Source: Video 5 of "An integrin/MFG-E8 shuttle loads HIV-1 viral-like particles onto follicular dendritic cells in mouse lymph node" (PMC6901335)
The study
The authors inject fluorescent HIV-1 viral-like particles or immune complexes into mice and use intravital two-photon and confocal microscopy to study how macrophages lining the lymph node sinus, follicular dendritic cells (FDCs) and B cells handle them.

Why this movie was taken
It follows a follicle in the inguinal lymph node of a living mouse after injection of preformed immune complexes containing phycoerythrin (ICPE, red). Injected antibodies show subcapsular sinus macrophages (SCSMs; CD169, white) and the FDC network (CD21/35, green). B cells (blue), transferred the day before, outline the follicle. The caption gives imaging from 45 min to 1 h 45 min after ICPE injection. The movie opens with one large panel (scale bar 50 µm; clock starts at zero, so it is not time since injection) and ends with two additional examples side by side (bars 20 µm left, 30 µm right) with their own clocks, printed as h:min:s. Arrows were added by the authors. Mouse strain is not stated for this movie.

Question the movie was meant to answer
How do the FDC network and its position relative to the SCSMs behave over time after immune complexes are injected?

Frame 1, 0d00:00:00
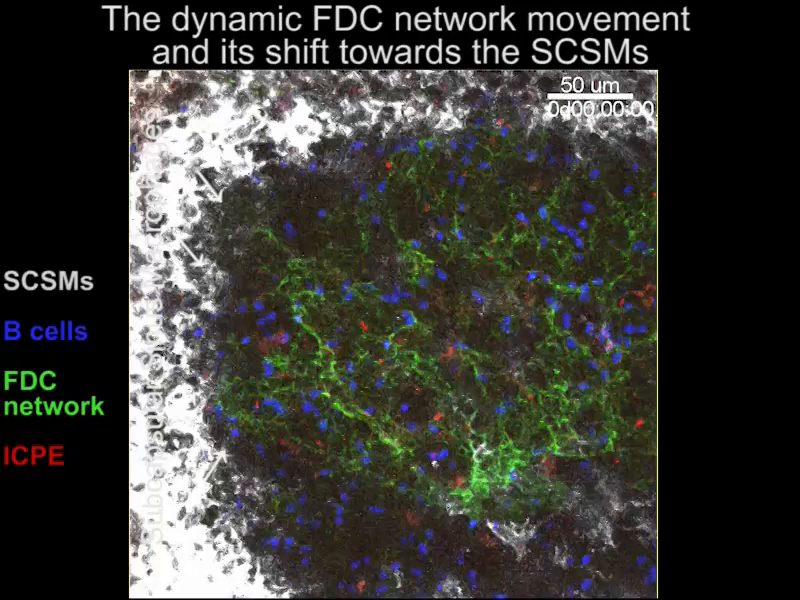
The follicle is positioned to take antigen from lymph and store it. Subcapsular sinus macrophages (SCSMs) form a dense CD169-positive rim around two of its sides, and inside, FDCs spread their CD21/35-rich processes into a loose mesh with a brighter knot deep in the follicle. The transferred B cells sit scattered through and around this mesh; they are only a sample, as unlabelled B cells presumably fill much of the dark space.

In other work, SCSMs capture immune complexes from lymph and pass them to B cells, which carry them on complement receptors to FDCs. FDCs then hold them for long periods using CD21/35 and Fc receptors. This movie asks whether the FDC network itself moves, and whether its distance from the macrophages changes after immune complexes arrive.

At this starting point, about 45 minutes after injection, that distance is uneven. A dark, FDC-poor band a few tens of micrometres wide separates mesh and macrophages along part of the rim, while between the arrows fine, weakly labelled processes nearly reach the SCSMs. ICPE appears as sparse spots and faint patches in the follicle, with no obvious coating of the network, so loading is probably still early. The saturated CD169 signal could hide ICPE held by the SCSMs. One frame cannot show movement.

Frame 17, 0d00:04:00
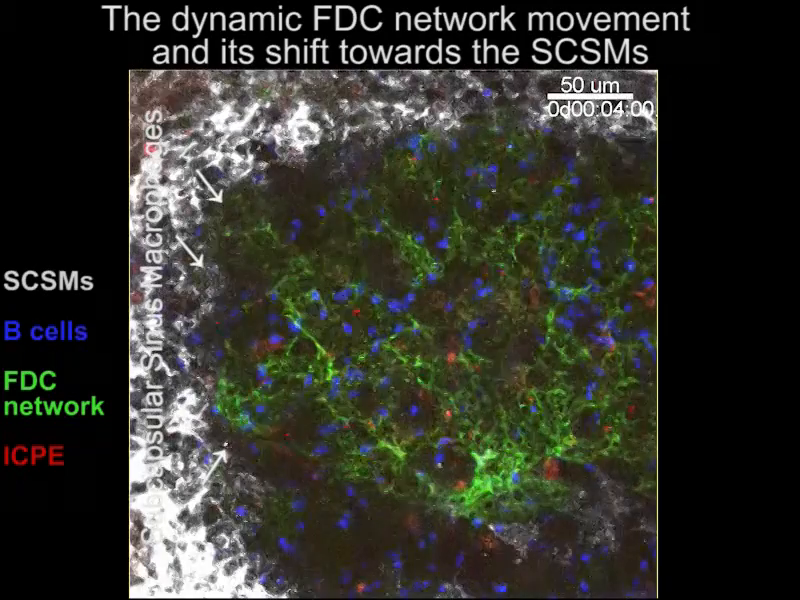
The FDC network holds its overall layout over these four minutes while B cells move through it. The bright knot and main mesh stay in place, but the scattered B cells are rearranged minute by minute, as expected for motile cells crawling over a more anchored stromal scaffold.

The mesh does change locally. The lower part of one long FDC strand fades as its upper part stays distinct, and processes at the follicle edge just above the lowest arrow grow brighter beside the SCSMs. FDCs may be extending or repositioning processes there, but faint mesh already occupied that spot, so a shift toward the macrophages is not yet shown.

CD169 signal dims along much of the rim, too broadly and quickly for macrophage loss; focal drift or bleaching is likelier, and drift could also alter the strands. With less saturation, the SCSMs reveal only sparse ICPE. Large ICPE patches inside the follicle stay put, perhaps within resident phagocytes, and the network still shows no obvious coating.

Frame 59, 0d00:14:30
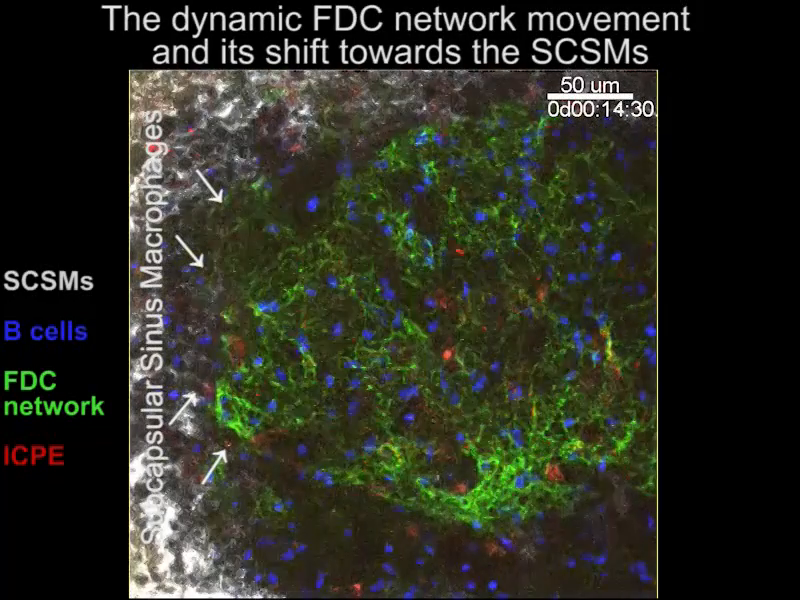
The FDC network now deforms on the side facing the SCSMs. An FDC bundle with B cells beside it moves toward the rim, and the large ICPE patch below it steadily covers about 15 µm in the same direction. The deep ICPE spot and the bright knot barely move, so this is not a sideways slide of the whole field. The long FDC strand breaks up, while processes between the lowest arrows consolidate into a dense bundle facing the macrophages. That bundle's outer edge advances little, so it gains mesh more than it gains ground. A small FDC tuft also appears late beside the uppermost arrow.

FDCs may be actively remodelling their processes, or moving cells and stroma may be pulling them. CD169 keeps fading, so focal drift through a sloping follicle edge could account for part of the apparent shift.

A few strands on the far side now overlap ICPE, possibly early loading, but most of the mesh remains uncoated. B cells continue to rearrange.

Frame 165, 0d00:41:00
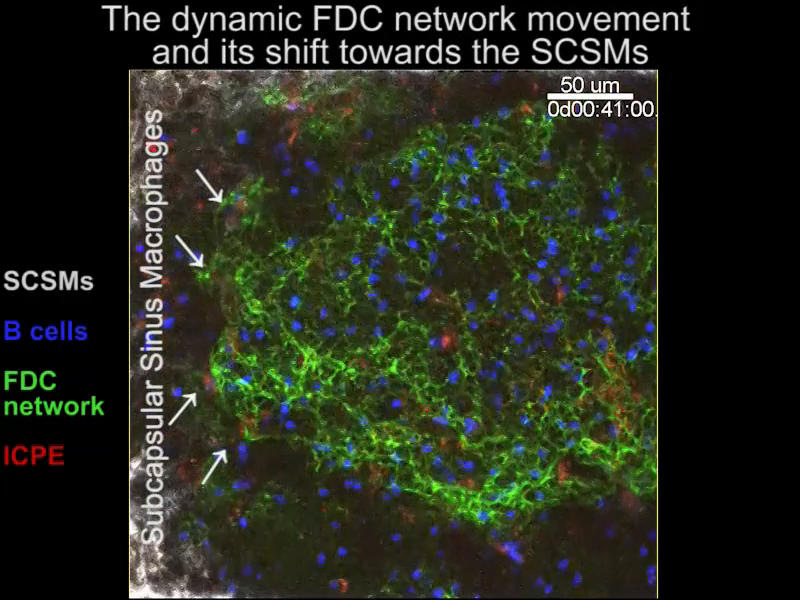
The FDC network fills in on its SCSM-facing side, and its front now comes closer to the rim at the upper arrows. The tuft at the uppermost arrow strengthens, and a new one appears at the second arrow by about 30 minutes and persists. Near the lower arrows, the isolated bundle joins a dense mesh reaching back toward the knot. Its bulk shifts up along the rim, leaving a thin strand by the lowest arrow, while its outer edge hardly advances.

FDC processes may be extending and reconnecting under traction from the B cells crowding among them. From about 26 minutes the deep ICPE spot also moves roughly 8 µm along the rim in the bundle's direction, while ICPE bodies at the rim stay within about 3 µm, so the inner tissue shifts or deforms past the rim and not only the FDC processes move.

CD169 keeps receding, and FDC mesh emerges along the upper rim where macrophages were visible. The imaged plane has therefore probably drifted somewhat, so mesh filling in cannot be read simply as growth, nor the true FDC-SCSM gap measured.

On the far side, ICPE overlaps a wider patch of FDC mesh, consistent with local loading, while most of the network stays uncoated.

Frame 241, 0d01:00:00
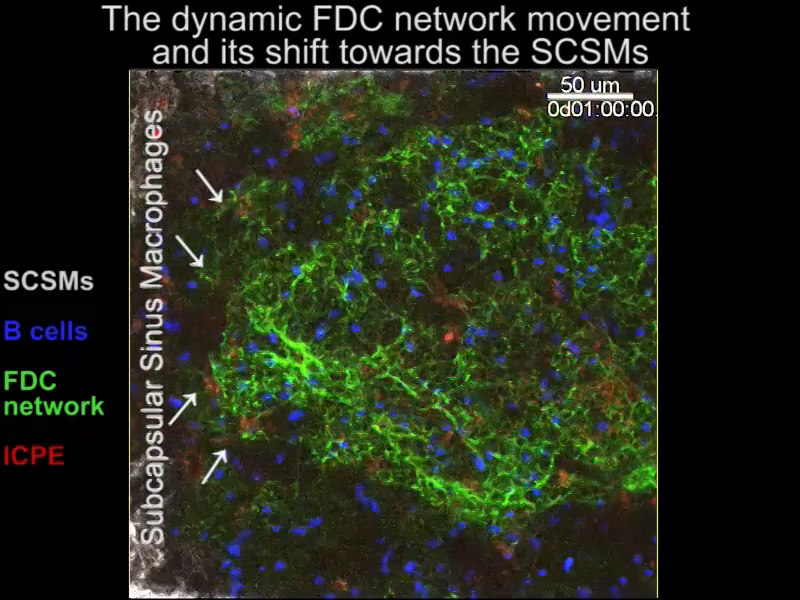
The FDC network now changes most just behind its SCSM-facing edge. From about 47 minutes, thin processes behind the lower-arrow bundle are replaced by a thick, branched trunk, which looks star-shaped by 54-57 minutes and ends as a stout strand angled toward the rim. A small ICPE spot stays at its junction and the deep ICPE spot barely moves, so the trunk appears in place rather than sliding in. FDCs may be gathering or thickening their processes there, but a main FDC branch coming into the imaged plane would look the same, and the still-receding CD169 signal favours some drift.

The front itself does not advance further. The bundle's outer edge holds, while the tufts at the two upper arrows thin to faint strands, so the closer approach I described there was not sustained in this plane.

ICPE still overlaps the far-side mesh without spreading across the network, so there is no sign of wider loading. B cells keep rearranging throughout.

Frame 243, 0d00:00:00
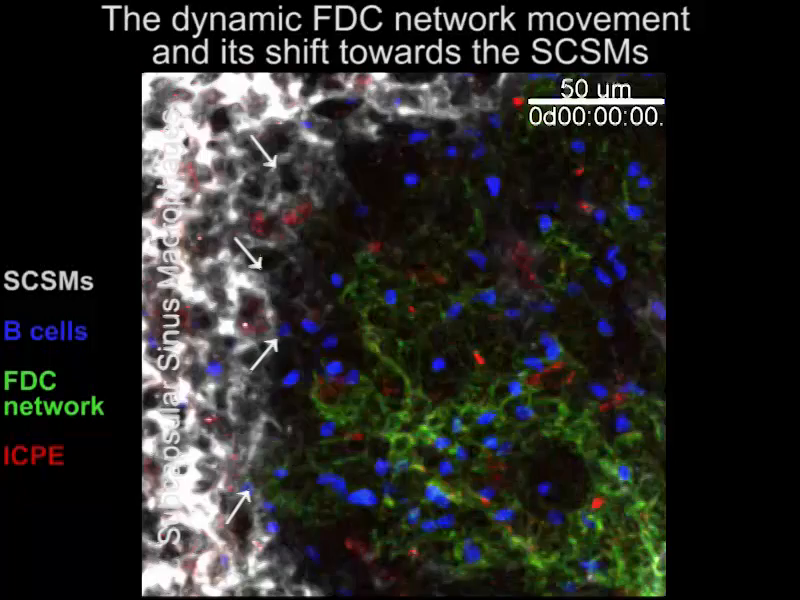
The movie now replays the first follicle's hour at 1.6 times the size: the FDC mesh, the ICPE and the individual B cells match the first panel at the same clock times. The return of strong CD169 signal is therefore a restart, not macrophage recovery, and what follows gives finer detail of the same events, not an independent example.

At this starting point, SCSMs form a broad honeycomb, probably because the plane cuts obliquely through their layer. ICPE fills a few cell-sized patches among them, consistent with uptake by SCSMs or neighbouring cells after lymph delivery. A few B cells lie within or against this layer, where they could collect complexes, though no transfer is seen.

The FDC network sits back from the rim. An FDC-poor gap of roughly 30 µm or more separates them near the upper arrows, while faint processes come much closer at the lowest one. ICPE meets the mesh only in patches, with no broad coating.

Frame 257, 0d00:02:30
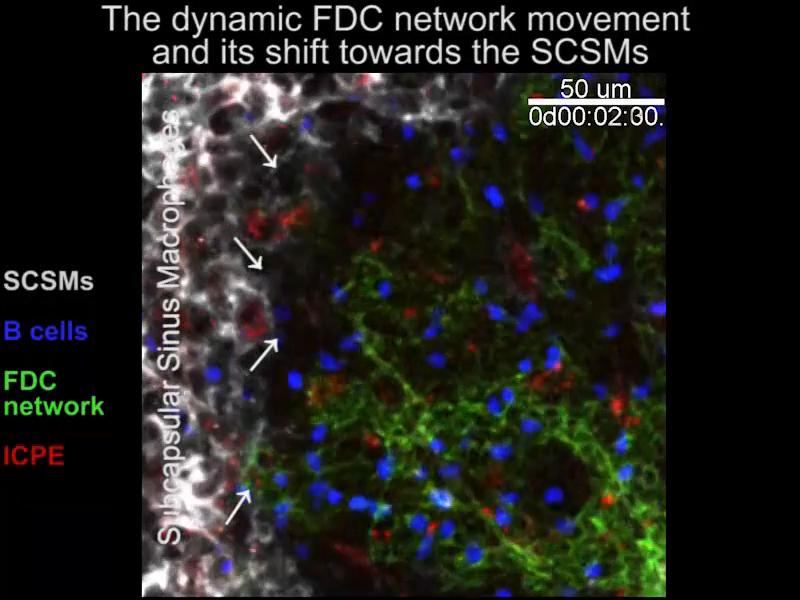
FDC signal appears at the edge of the macrophage layer by the lowest arrow within the first minute and persists. It sits along a fading CD169-positive strand, with small ICPE spots nearby. An FDC process may be reaching the SCSMs there, but CD169 dims across the whole rim at the same time, so drift of the plane or unmasking of weak existing mesh is at least as likely. Elsewhere the front does not clearly advance: the long strand and the main mesh keep their positions, and the gap beside the upper arrows remains.

B cells again move through this steadier scaffold, but not equally. Several in the follicle change place within a minute, while one inside the SCSM layer and one just outside it hardly move, perhaps held by contact with neighbouring cells.

The ICPE patches among the SCSMs stay put and stand out as CD169 fades, which fits retention by resident cells. ICPE at the mesh tip facing the rim overlaps FDC signal more clearly, possibly local loading; there is still no network-wide coating.

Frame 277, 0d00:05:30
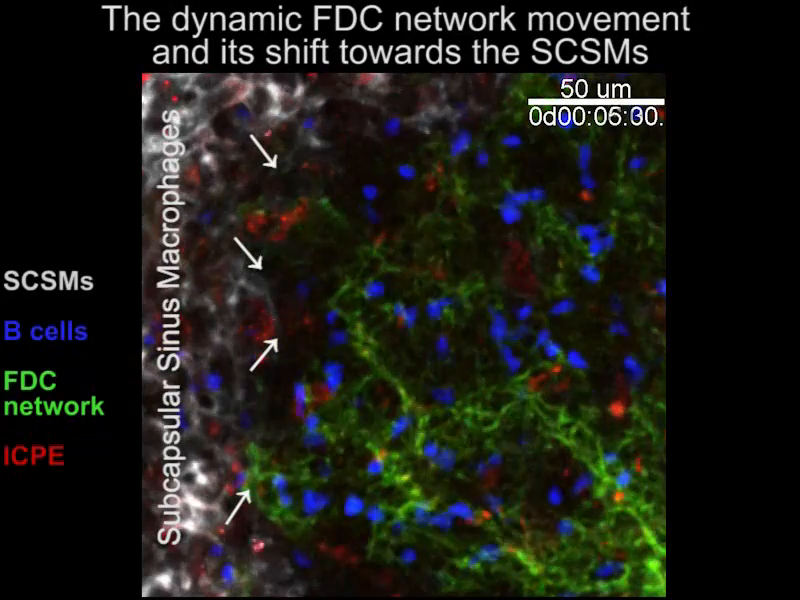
The FDC network strengthens its foothold at the lowest arrow. The process that appeared there earlier brightens and joins the mesh behind it through a curved band, with small ICPE spots still alongside. Faint FDC signal also emerges beside the ICPE patch between the upper arrows, inside what looked like an FDC-poor gap. The long strand moves only a few micrometres, so the whole network does not advance.

Deeper in, FDC branches gradually become clearer where they converge beside an ICPE patch, and mesh begins to brighten around a B cell that touches a small ICPE spot at the strand's base. The round mesh-free space nearby stays open and gains a second labelled B cell, so it is a cell-filled pocket and not a gap being closed by growing processes. The CD169 pattern keeps changing as it fades, so some of the new FDC signal near the rim may come from a slightly different plane.

B cells gather around the ICPE patch at the mesh tip, where they could touch antigen, though no pickup is seen. The FDC overlap I noted there weakens, so it is poor evidence of loading. Other small spots on the mesh do overlap ICPE.

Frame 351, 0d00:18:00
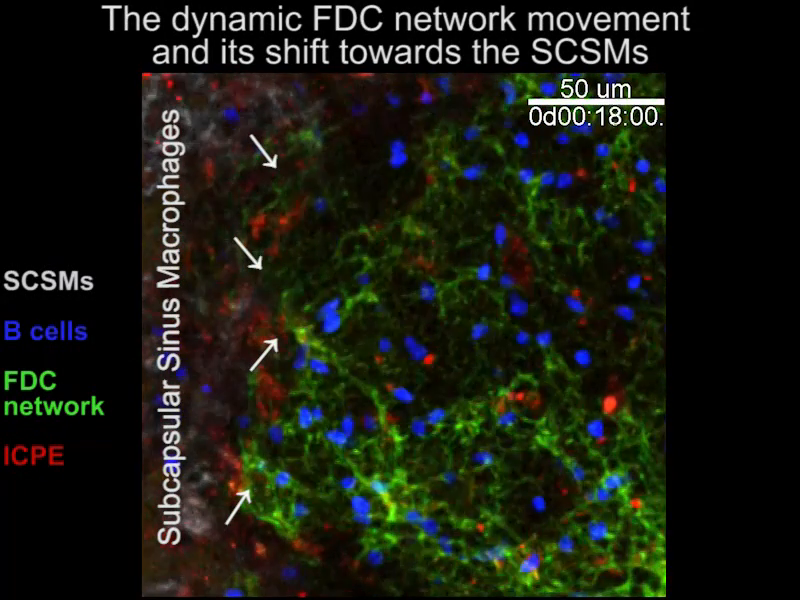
The FDC network now closes part of its gap to the SCSMs. The upper part of the long strand bends toward the third arrow and ends roughly 10 µm from its tip instead of nearly 30 µm, mostly between about 7 and 12 minutes. The ICPE patch at the mesh tip travels nearly 20 µm the same way, while the deep ICPE spots and the ICPE between the upper arrows hold, so this is local deformation rather than a sideways slide. It is a closer look at the shift seen in the first panel, not a second instance.

FDC processes may be extending, or stroma and crowding B cells may be pulling them. With CD169 still fading, focal drift probably explains much of the faint mesh emerging at the upper arrows.

Deeper, an FDC star brightens around a B cell that stays put as its neighbours move, perhaps held by adhesion. A small ICPE-bearing body changes shape and wanders through the mesh-poor space, suggesting a motile carrier cell of unknown type. Most mesh remains uncoated.

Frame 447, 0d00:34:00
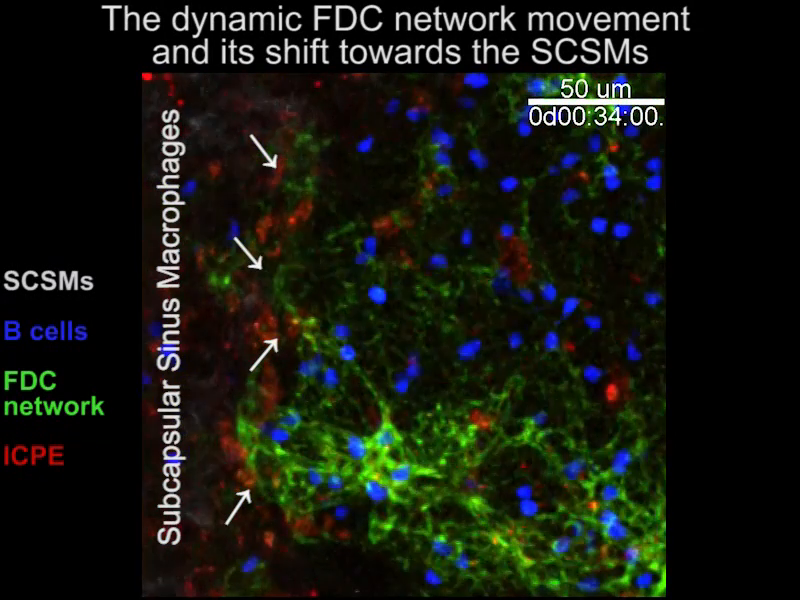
The FDC network concentrates its mass behind the lower arrows without pushing its front much closer to the SCSMs. The star at the strand's base persists to about 31 minutes. A second node then brightens above it, and by 34 minutes dense branches run from there to the rim. The bundle's bulk moves up along the rim and leaves mesh-free space below, while the long strand fades toward the third arrow. A small FDC tuft emerges beyond the second arrow, among ICPE patches.

FDC processes may be gathering, but fading CD169 still suggests focal drift.

An ICPE patch in the mesh compacts and shifts roughly 15 µm rimward. The deep spot moves only about 5 µm, along the rim and not toward it, so different parts of the follicle move by different amounts and in different directions. B cells overlap the patch without visible uptake. Two others linger in an FDC-poor pocket from about 26 minutes, while most keep moving. Network-wide ICPE coating remains absent.

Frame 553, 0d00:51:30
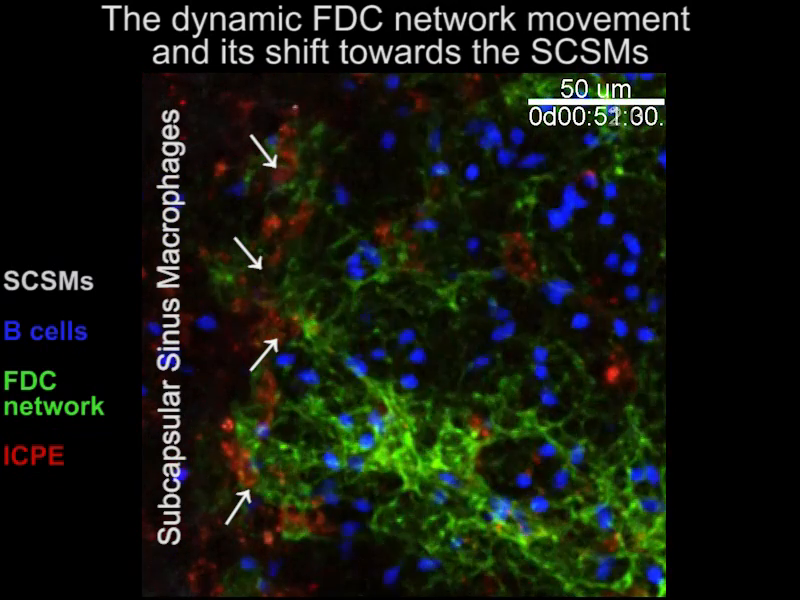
The FDC network reorganises behind its front instead of advancing. Its lower bundle already abutted the ICPE patches at the rim, and its outer edge holds while it dims. By about 43-46 minutes, processes thicken into a diagonal band that again links the node to the third arrow. From about 48 minutes, stout branches gather beside the node, next to an ICPE patch that has stopped moving rimward; this is the trunk of the first panel seen in more detail. FDCs may be consolidating processes, but focal drift remains possible. The deep ICPE spot moves about another 6 µm along the rim while the rim ICPE bodies shift by only 2-3 µm, so the inner follicle is still deforming. CD169 is now almost gone, so the FDC-SCSM gap cannot be measured.

FDC branches also outline a clearer round pocket, roughly 25-30 µm wide, containing B cells and small ICPE spots; unlabelled cells probably fill the rest. Among the upper mesh, a stationary ICPE patch resolves into a ring with a dark centre, perhaps vesicles around a phagocyte's nucleus. B cells keep rearranging, and most mesh stays uncoated.

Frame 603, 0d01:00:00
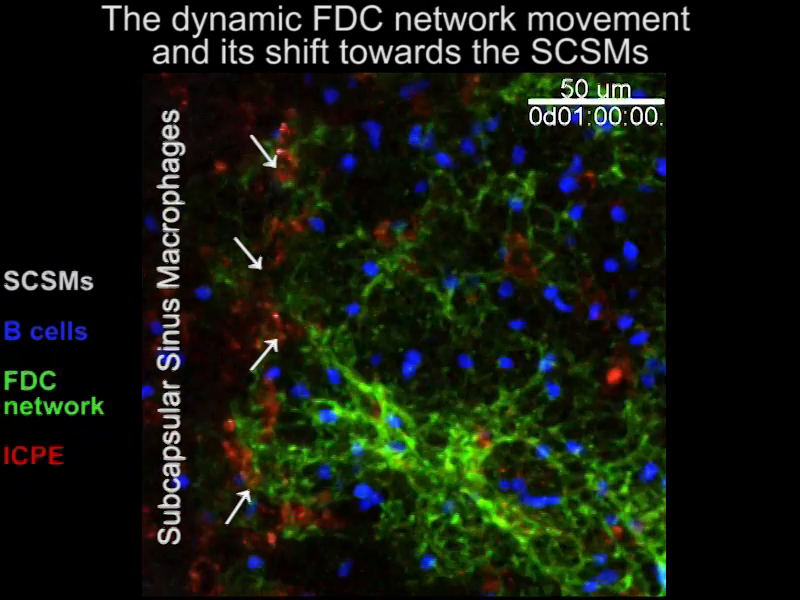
The FDC network consolidates behind its front and ends the hour without advancing further toward the SCSMs. From about 54 minutes, the branches beside the lower node thicken into a stout trunk angled toward the third arrow, with an ICPE patch lodged in it. The small tuft beside that arrow fades to a faint strand, and the lower bundle's outer edge holds. FDCs may be gathering processes along this line, but a main branch entering the focal plane would look similar.

Finer FDC processes also appear around the ICPE ring in the upper mesh, mostly after 57 minutes. The ring and the deep ICPE spot barely move, so this is not a sideways slide of the field.

One B cell position on an FDC strand above the round pocket stays occupied throughout while neighbours move and a cluster near the upper mesh disperses. This suggests lingering contact, unless cells replaced one another there.

Most mesh still lacks ICPE. Overall, the movie supports a local, mainly early rimward shift followed by reorganisation, but CD169 loss leaves the final FDC-SCSM distance unresolved.

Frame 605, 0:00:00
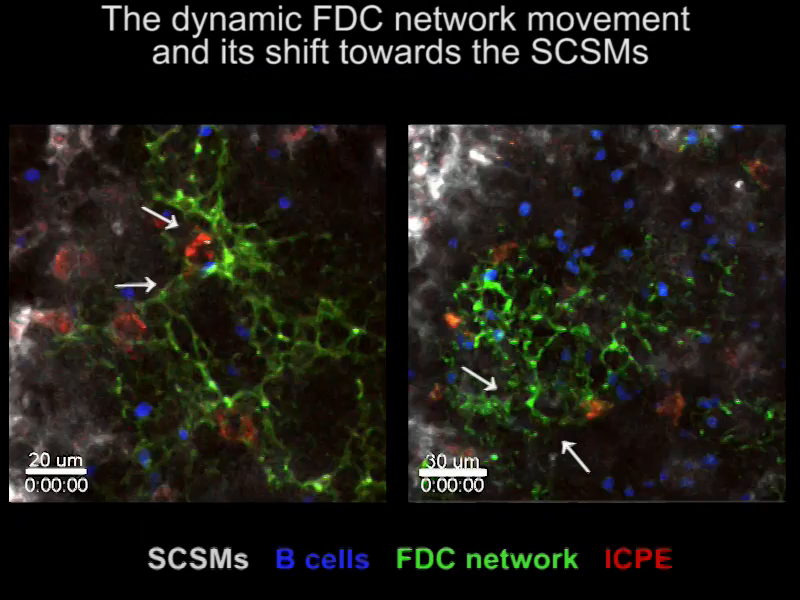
No biological change can be read across this step, because the movie cuts to two additional examples whose clocks restart at zero. Both serve as tests of whether the local rimward shift recurs. The strong CD169 signal is again a new baseline, not macrophage recovery.

In the left example, FDCs form an open web of branches around mesh-free pockets, probably filled by unlabelled cells. Most of the web sits tens of micrometres behind the SCSMs, although faint processes lower down reach an ICPE-rich patch at the rim. By the upper arrow, a roughly cell-sized ICPE body lies against a dense FDC node, with a B cell touching both. This could be a phagocyte holding complexes beside the network, but no transfer is seen.

In the right example, the FDC mesh is more compact and fragmented, with fuzzy, fine processes near the left arrow. ICPE patches sit mainly around its edge, some overlapping FDC signal. Neither network is broadly coated.

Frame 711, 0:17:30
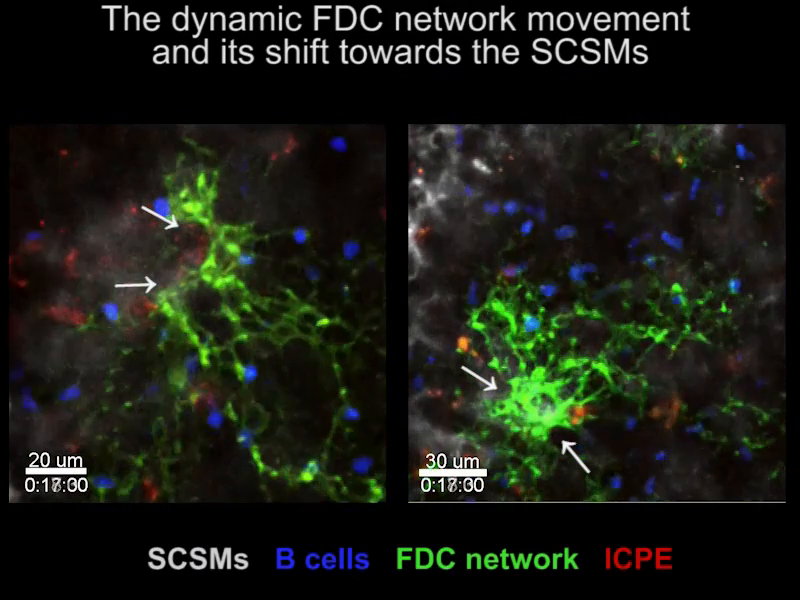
In the left example, the FDC network briefly spans its gap to the macrophage side. A process running past the lower arrow brightens from about 4 minutes and peaks near 8. It wraps around one ICPE-bearing cell and reaches a second at the rim, then fades by about 12 minutes, so the contact is not sustained in this plane. A B cell settles on this process between the two ICPE-bearing cells and stays there as others move. It could sample or collect complexes, though no pickup is seen. FDC branches also thicken beside the lower arrow, and an open loop above the upper arrow compacts into a tuft after about 12 minutes. The ICPE body at the node loses about half its signal by 6 minutes but persists dimly, without visible loading of the node; drift or bleaching could explain this.

In the right example, FDC mesh thickens between the arrows by 3 minutes and becomes a dense star by 6. It peaks near 8-14 minutes, then opens slightly around a small centre while thick branches join it to the upper mesh. FDCs may be gathering processes. However, over the first 12 minutes one neighbouring ICPE body shifts about 10 µm and another dims by about half, so an FDC body passing into the imaged plane is at least as likely.

B cells keep rearranging in both, and network-wide ICPE coating remains absent.

